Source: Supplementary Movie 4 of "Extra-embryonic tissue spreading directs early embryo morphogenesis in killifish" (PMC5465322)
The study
The authors film living embryos of the killifish Austrolebias nigripinnis around epiboly, when tissues spread over the egg. Embryonic cells of the deep cell layer (DCL) lie beneath a thin surface epithelium, the enveloping cell layer (EVL). The authors use imaging, perturbations and physical modelling to study how DCL cells move and spread.

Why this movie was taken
It belongs to the part on DCL cell motility near borders between EVL cells. The embryo overexpresses Rac1-T17N, a dominant-negative form of the small GTPase Rac1, and lifeact-GFP, which labels F-actin. The look-up table is inverted, so darker means more signal. Single panel: two DCL cells (the large round objects) and an EVL cell border (the dark diagonal line). Each frame is a confocal z-stack maximum projection; images were taken every 3 min. No clock is printed and the exact stage is not given for this movie. Scale bar 10 µm.

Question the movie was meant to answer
With Rac1 function disturbed, what do the protrusions, shape and position of DCL cells near an EVL cell border do over time?

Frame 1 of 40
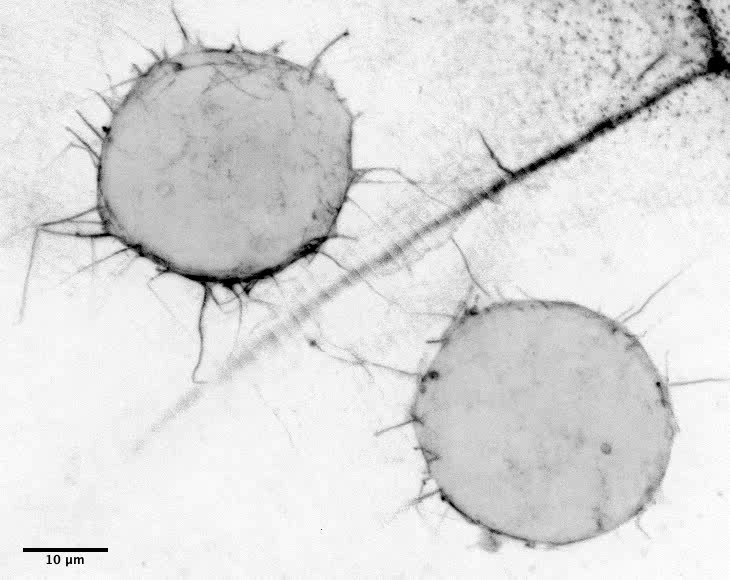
Two deep-layer (DCL) cells sit beneath the enveloping epithelium (EVL), rounded and bristling with filopodia but without any broad lamellipodium. The EVL is a thin sheet whose cells join at actin-rich borders. Lifeact-GFP marks one such border, leading to a junction where several EVL cells meet, while actin puncta nearby probably belong to microvilli or microridges on the EVL surface. The border's fading at one end more likely reflects the curved embryo leaving the imaged stack than actin loss.

DCL cells use the EVL's underside as a substrate, and its borders may offer different adhesion or stiffness. In many migrating cells, Rac1 activates WAVE and Arp2/3 to build lamellipodia; fibroblasts lacking Rac lose lamellipodia and migrate poorly but still make filopodia (PMC3817791). Rac1-T17N sequesters Rac activators. In the study's movies without it, DCL cells also show few sheet-like protrusions and advance behind one-sided filopodial brushes, so a missing lamellipodium alone says little. The test is whether protrusions polarise and move the cell relative to a border.

Both cells are about 30 µm across, and some thin protrusions exceed 10 µm. Several reach the projected border. One from the upper cell crosses it and, in projection, meets a filopodium at the lower cell's edge, though contact cannot be proved. The upper cell's cortical F-actin is densest on the side nearer the border, perhaps a sign of polarity. One frame cannot show whether either cell is moving or pulling.

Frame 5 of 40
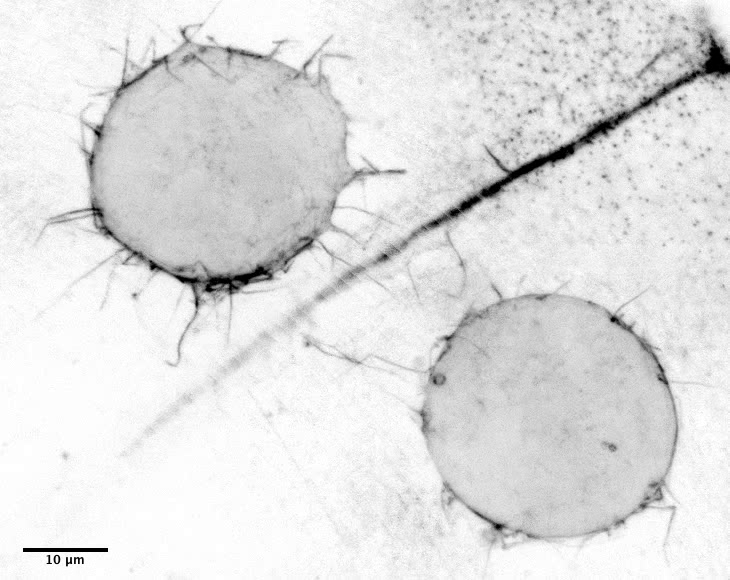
Over about 12 minutes the DCL cells keep remodelling their filopodia but hardly travel. Both stay round, and their bodies shift by only about 1 µm, with no advance onto the border. The lower cell loses several filopodia from its border-facing flank and gains thin ones on the far side, while the upper cell rearranges its fringe. Filament assembly and disassembly therefore continue under Rac1-T17N, yet no broad lamellipodium forms.

The upper cell's border-crossing filopodium still ends close to the lower cell at 9 minutes but stops several micrometres short at 12, so this near-contact comes apart without moving either cell. Some filopodia last throughout. The lower cell's long process keeps its tip near the border in almost the same place, so it is probably attached, perhaps to the EVL underside. The upper cell's margin is drawn into a small cone at the base of one filopodium, suggesting local tension, whereas a curved filopodium between the lower cell and the border looks slack.

The upper cell's border-facing cortex stays actin-rich but becomes more tangled, so this polarity persists without producing directed movement so far. The clearer EVL border and puncta probably reflect a small focus change.

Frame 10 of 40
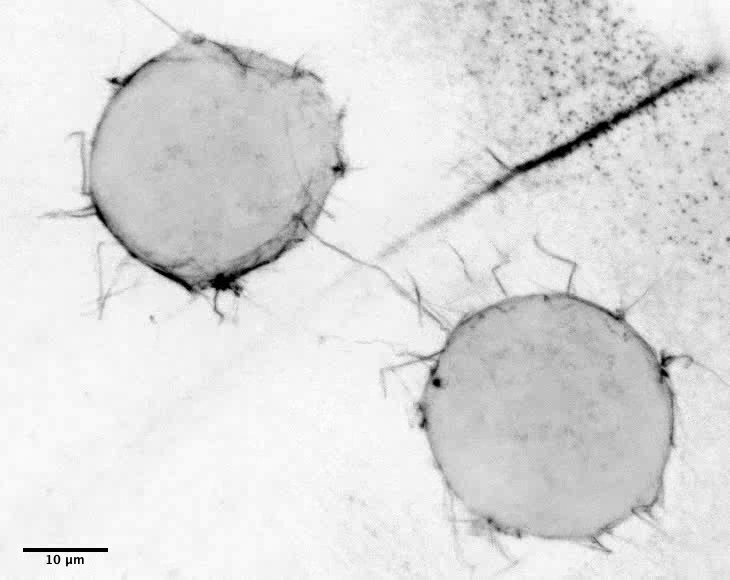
The two DCL cells become linked again, or nearly so, by thin F-actin processes spanning the EVL border, while their bodies stay in place. The upper cell keeps sending a filopodium from its border-facing side across the projected border, and one from the lower cell approaches it. Over about 6 minutes the two align into a nearly continuous strand, renewing the near-contact lost earlier. They may adhere tip to tip or slide alongside each other, but the projection cannot prove contact. The strand straightens, so it may be under tension, yet neither cell is pulled closer; their centres move slightly apart, by just under 1 µm.

The upper cell's fringe thins as several filopodia shorten into actin-dense knots, probably by retraction and bundle collapse, and its margin becomes more angular between these points. The lower cell regains filopodia on its border-facing side, some sharply kinked, reversing its earlier loss there. Its long process fades, but the tip barely moves, still consistent with attachment. The border's fading probably reflects focal drift, which may also hide some filopodia. No broad lamellipodium appears.

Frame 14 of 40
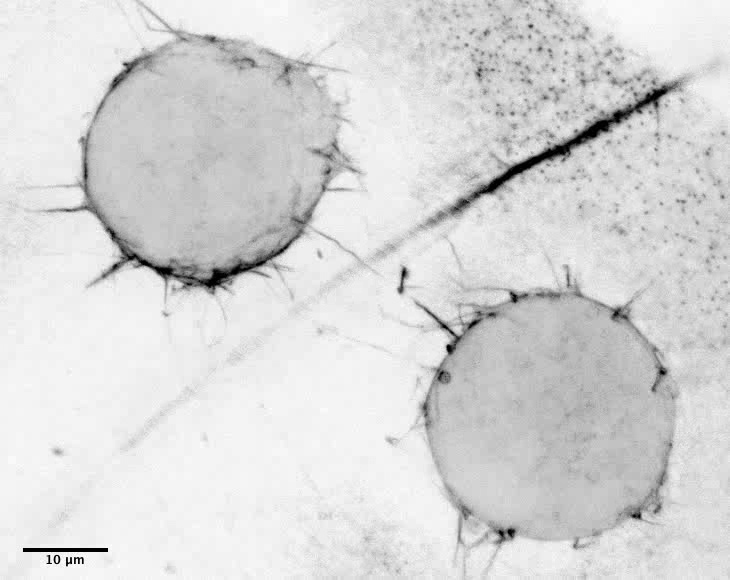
The filamentous link between the two DCL cells breaks up over these 12 minutes. The strand stays nearly continuous at first. The lower cell's side then becomes a thicker, actin-dense, bent process, and finally a gap opens, with a dense rod lying apart from its shortened shaft. The rod could be a severed or stranded tip, or its connection may be too thin or deep to see. Neither body recoils or advances by more than about 1 µm, so any tension in the link was too weak to move the cells.

The lower cell also withdraws a kinked filopodium: its kink first sinks toward the cortex while its tip barely moves, then most of the remainder is lost. This suggests reeling in at the base, probably by rearward actin flow, with the tip held until late.

Meanwhile, the upper cell's dense knot opens into a fringe of new filopodia and its angular margin rounds up. Filopodial turnover thus continues without lamellipodia or net migration. The lower cell's long process keeps its anchored tip.

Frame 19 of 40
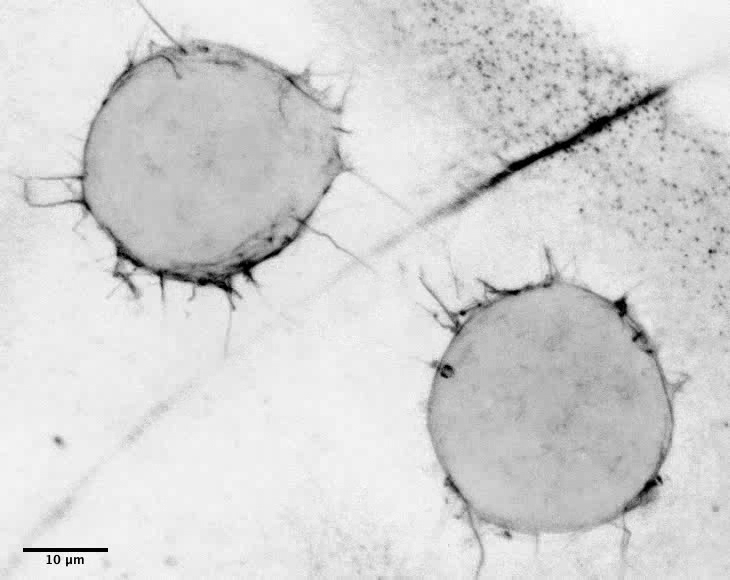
The upper DCL cell now deforms toward the EVL border without moving there. From about 6 minutes in, its border-facing margin is drawn into a cone ending in a thin filopodium that reaches the projected border. The adjoining membrane flattens, suggesting sustained tension on an attached tip, but the far side of the cell stays put. A second filopodium keeps its tip beside the border, while a new one grows to it from the actin-rich cortex. Two far-side filopodia become bridged at their ends, perhaps by adhesion.

The lower cell's rod reappears joined to its shaft by a kinked process within 3 minutes, so the earlier "severed tip" was probably still connected; it then fades as the process is dismantled. The cell's long process also fades nearly from view, so its anchorage can no longer be judged. On the flank away from the upper cell, filopodia lie along the cortex, then condense into dense knots, probably by bundle collapse.

Under Rac1-T17N, filopodia still appear able to pull on the margin, but the cell as a whole does not follow.

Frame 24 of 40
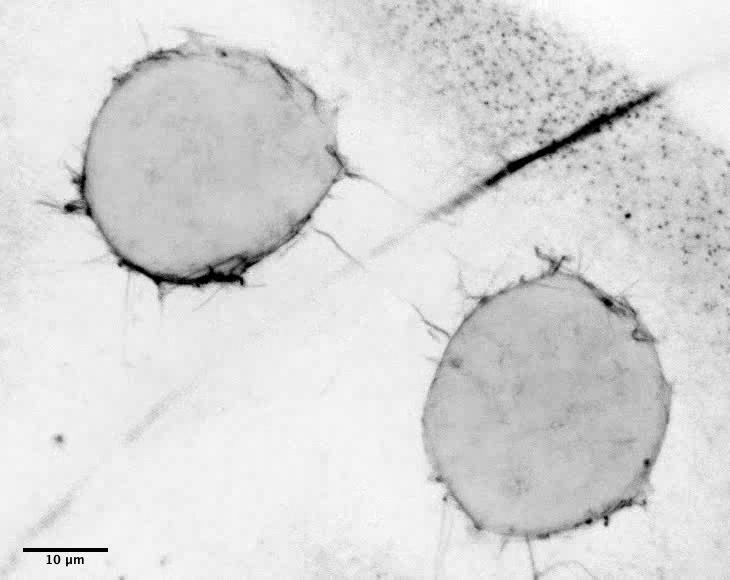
The lower DCL cell now also deforms toward the EVL border. During the second half of these 15 minutes, its border-facing margin rises by about 1.5 µm to a blunt apex beneath a filopodial cluster, with flatter flanks on either side. The opposite margin does not follow, so the cell stretches slightly rather than migrating. Pulling by attached filopodia is a likely cause, although the cluster is kinked by the end. A smaller corner at another filopodium's base sharpens and then relaxes, suggesting that such loads can be short-lived.

The upper cell keeps its filopodium, and its cone deepens for about 9 minutes and then begins to shrink, consistent with an attachment whose load is changing. At 9 minutes the two cells again nearly meet: a faint process from the upper cell and a long one from the lower cell approach each other across the border, and both are withdrawn within 6 minutes. The upper cell's bridged far-side filopodia collapse into a knot within about 6 minutes, while the fringe on its lower side shortens into a dense cortical F-actin band, probably through retraction and bundle collapse. In the lower cell, dense knots loosen into filaments and loops, so the collapsed actin remains dynamic. Under Rac1-T17N, local deformation still produces no net travel.

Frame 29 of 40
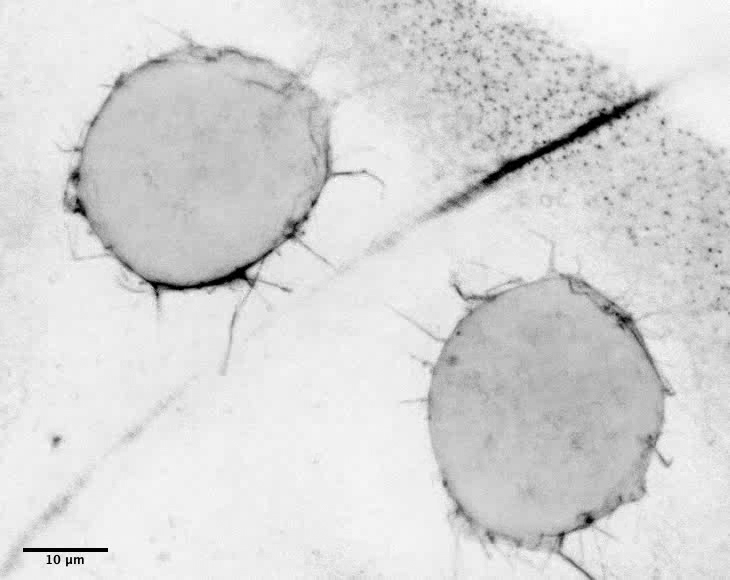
The upper DCL cell's border-facing cone relaxes as its filopodium slackens. The filopodium first reaches the projected border as a clearer shaft, then bends about 9 minutes in. Its end shifts a few micrometres along the border toward the cell, and by 15 minutes the visible hook stops short. The cone draws back steadily by roughly 1.5 µm over the whole interval, starting before the bend appears. Tip slippage along the EVL would release tension and fit this, but the order does not show that slackening caused the relaxation, and twisting of the actin core can buckle filopodia in other cells (PMC8960877).

The same cell keeps probing: its lower actin band compacts while sprouting filopodia, and one over 10 µm long reaches the projected border, extending mostly in the last 3 minutes. The dense cortex may supply actin for such regrowth.

The lower cell's apex sharpens and then blunts by about 1 µm. On the side facing away from the border it builds a thick, straight actin process that lasts from about 6 minutes to the end, with the margin drawn out at its base, suggesting an opposing pull. A narrow web about 2 µm wide fills in between filopodia on this far side. Under Rac1-T17N, filopodia still extend and apparently pull in several directions, but neither cell makes net progress.

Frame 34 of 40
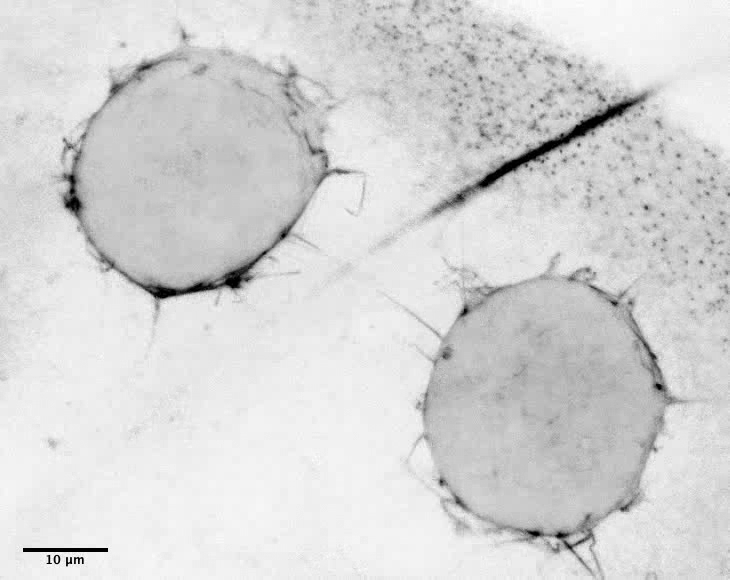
The DCL cells again turn over their filopodia without gaining ground, and their deformations switch sites. The upper cell's newest long filopodium thins within 3 minutes, shortens to a remnant by 6 and is gone by 9. A long-lived neighbour, which had kept its tip beside the border, shortens too and no longer reaches it. Focal drift later dims this stretch of border, but these retractions are probably real. Neither probe drew the body after it.

The upper cell's border-facing corner looks sharper again as the flank below flattens, but its tip does not advance toward the border. The filopodium there stays sharply hooked. Its bend moves about 2 µm toward the cell as the straight base shortens, so the kink is being reeled in, probably by rearward actin flow, and is not held in place. The distal part curls back away from the border and probably carries little load, so the corner may reflect cortical shape more than pull.

The lower cell's border-facing apex blunts. On its opposite flank, a straight process appears along the cortical bundles, looks crumpled at 12 minutes, then is straight above a newly drawn-out corner, suggesting renewed pull directed away from the upper cell. The thick process on the side opposite the border also persists. Competing, short-lived pulls, with no single dominant front, could explain why neither cell travels.

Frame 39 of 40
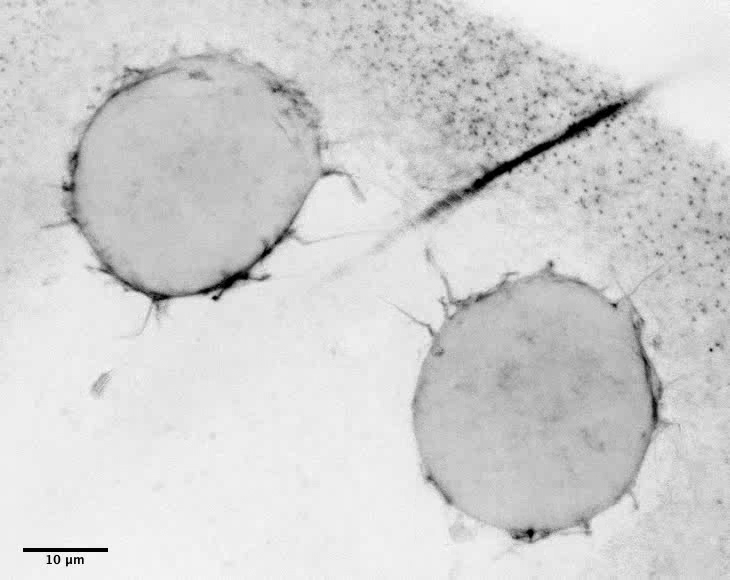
The DCL cells keep swapping filopodia, and their balance of pulls shifts, yet neither migrates. The upper cell loses its hooked filopodium beyond the bend within 6 minutes, leaving a short, stout spike from which a curved process later extends. Its border-facing cone survives this loss, supporting the idea that the distal hook carried little load; a stiff cortex could also hold the shape. Below the cone, a new filopodium about 11 µm long reaches the projected border, replacing the probe lost earlier.

The lower cell withdraws long filopodia from the side opposite the border, leaving dense knots, and its far-flank process shortens beside thickening cortical bundles. Its border-facing apex re-forms, and a crumpled cluster gives way to a distinct filopodium. The whole cell shifts roughly 1 µm toward the upper cell's side, perhaps because opposing pulls weaken, though drift could explain so small a step. Under Rac1-T17N, filopodia still renew and deform the cells, but no broad lamellipodium appears.

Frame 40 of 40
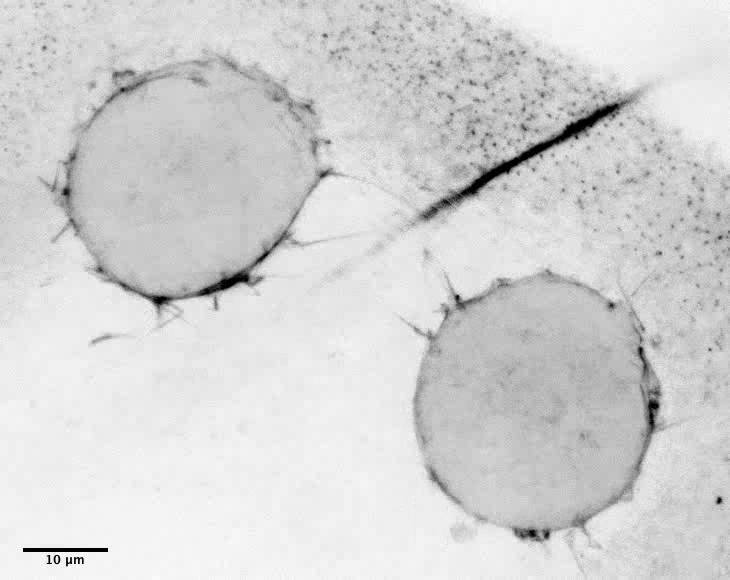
The upper DCL cell renews its reach toward the EVL border in this last 3 minutes. The thick, curved process on its cone gives way to a thin, gently arched filopodium about 11 µm long that ends at the projected border. One interval cannot show whether it straightened or was replaced. The cone persists and the neighbouring long filopodium keeps its course, so both may be attached, but the body does not follow. The same cell sprouts short filopodia on its far side and from a dense cortical knot below, a reminder that probing is not confined to the border side.

The lower cell's border-facing apex blunts again, while an actin knot opposite the border loosens and a thin process appears beside it.

Over 117 minutes, with Rac1 function disturbed, these DCL cells stay rounded, keep making filopodia on many sides and sometimes deform locally, but make no sustained advance toward the border. In the study's movies without Rac1-T17N, DCL cells also lack broad lamellipodia, yet gather one-sided filopodial brushes and move; one travels about 20 µm in under half an hour at a border. This fits a need for Rac1 in polarising protrusion and turning contacts into movement, although two cells cannot establish it.

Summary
DCL cells explore the EVL's underside with F-actin protrusions. Over 117 minutes under Rac1-T17N, two cells beside an EVL border kept renewing filopodia but formed no visible broad lamellipodium. An upper-cell filopodium already spanned the border at the start; by 27 min, filopodia from the two cells formed a nearly continuous strand, which broke up by 39 min. The upper cell's border-facing margin drew into a cone from about 45 min, was deepest near 63 min, relaxed by 84 min and later re-formed a modest corner that persisted to the end. The lower cell raised and blunted its own apex repeatedly from about 60 min, while a thick process formed on its opposite side from about 75 min. Filopodia probably adhered and pulled locally, but the cell bodies did not follow onto the border.

Small shifts accumulated. The upper cell ends about 4 µm away, mainly parallel to the border; the EVL's own texture moves only up to about 1.5 µm, so most of this is real, slow displacement. The lower cell ends about 2 µm nearer the border's first position. Centre-to-centre spacing widens from about 48 to 50.5 µm while the strand forms and breaks, then returns to near 48.5 µm.

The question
With Rac1 function disturbed, these cells keep dynamic filopodia, stay roundish with local corners and cones, and remain on either side of the border. Filopodia repeatedly reach the projected border (frames 21 and 40) or cross it (frames 1 and 10), yet neither body advances onto it. The border itself shifts about 1.5 µm beside the lower cell, leaving a true approach of well under 1 µm. In the study's movies without Rac1-T17N, DCL cells also lack broad lamellipodia, and their filopodia kink too, but they gather dense one-sided brushes. One moves about 20 µm off a border and much of the way back (Movie 3); another, elongated, travels about 20 µm at a border in under half an hour (Movie 5). The contrast is therefore in polarised protrusion and travel, not in lacking a lamellipodium. It fits a requirement for Rac1 in polarising protrusions and moving along borders, and agrees with Rac-deficient fibroblasts, which still make filopodia but migrate poorly (PMC3817791). These are few cells from different embryos, and a projection cannot prove contact.

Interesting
1. The upper cell keeps an actin-rich cortical crescent on its lower, partly border-facing side throughout (frames 1 to 40), although its part away from the border thins. Polarity may survive without productive migration. I am confident it persists, unsure of its cause. Imaging myosin and active RhoA, or inhibiting ROCK, would test whether it is contractile.

2. Filopodia bend sharply, and a corner persists while its filopodium is hooked (frame 34) and after the hook is lost. The bend moved about 2 µm toward the cell as the base shortened, so it was probably reeled in and not pinned; the corner may then reflect a stiff cortex. Twisting of the actin core can also buckle filopodia in other cells (PMC8960877). I am fairly sure of the geometry and unsure of the mechanics. Laser-cutting the straight base and measuring recoil would show whether it carries tension.

3. The cells' filopodia meet in projection (frame 1), align into a temporary strand (frame 10) and nearly meet again (frame 22). It could be cadherin adhesion, sliding contact or mere overlap. Alignment is clear, contact is not, and the cells never drew together while the strand lasted. Two-colour membrane labelling of neighbouring cells with tagged E-cadherin, in thin z-slices, would test it.

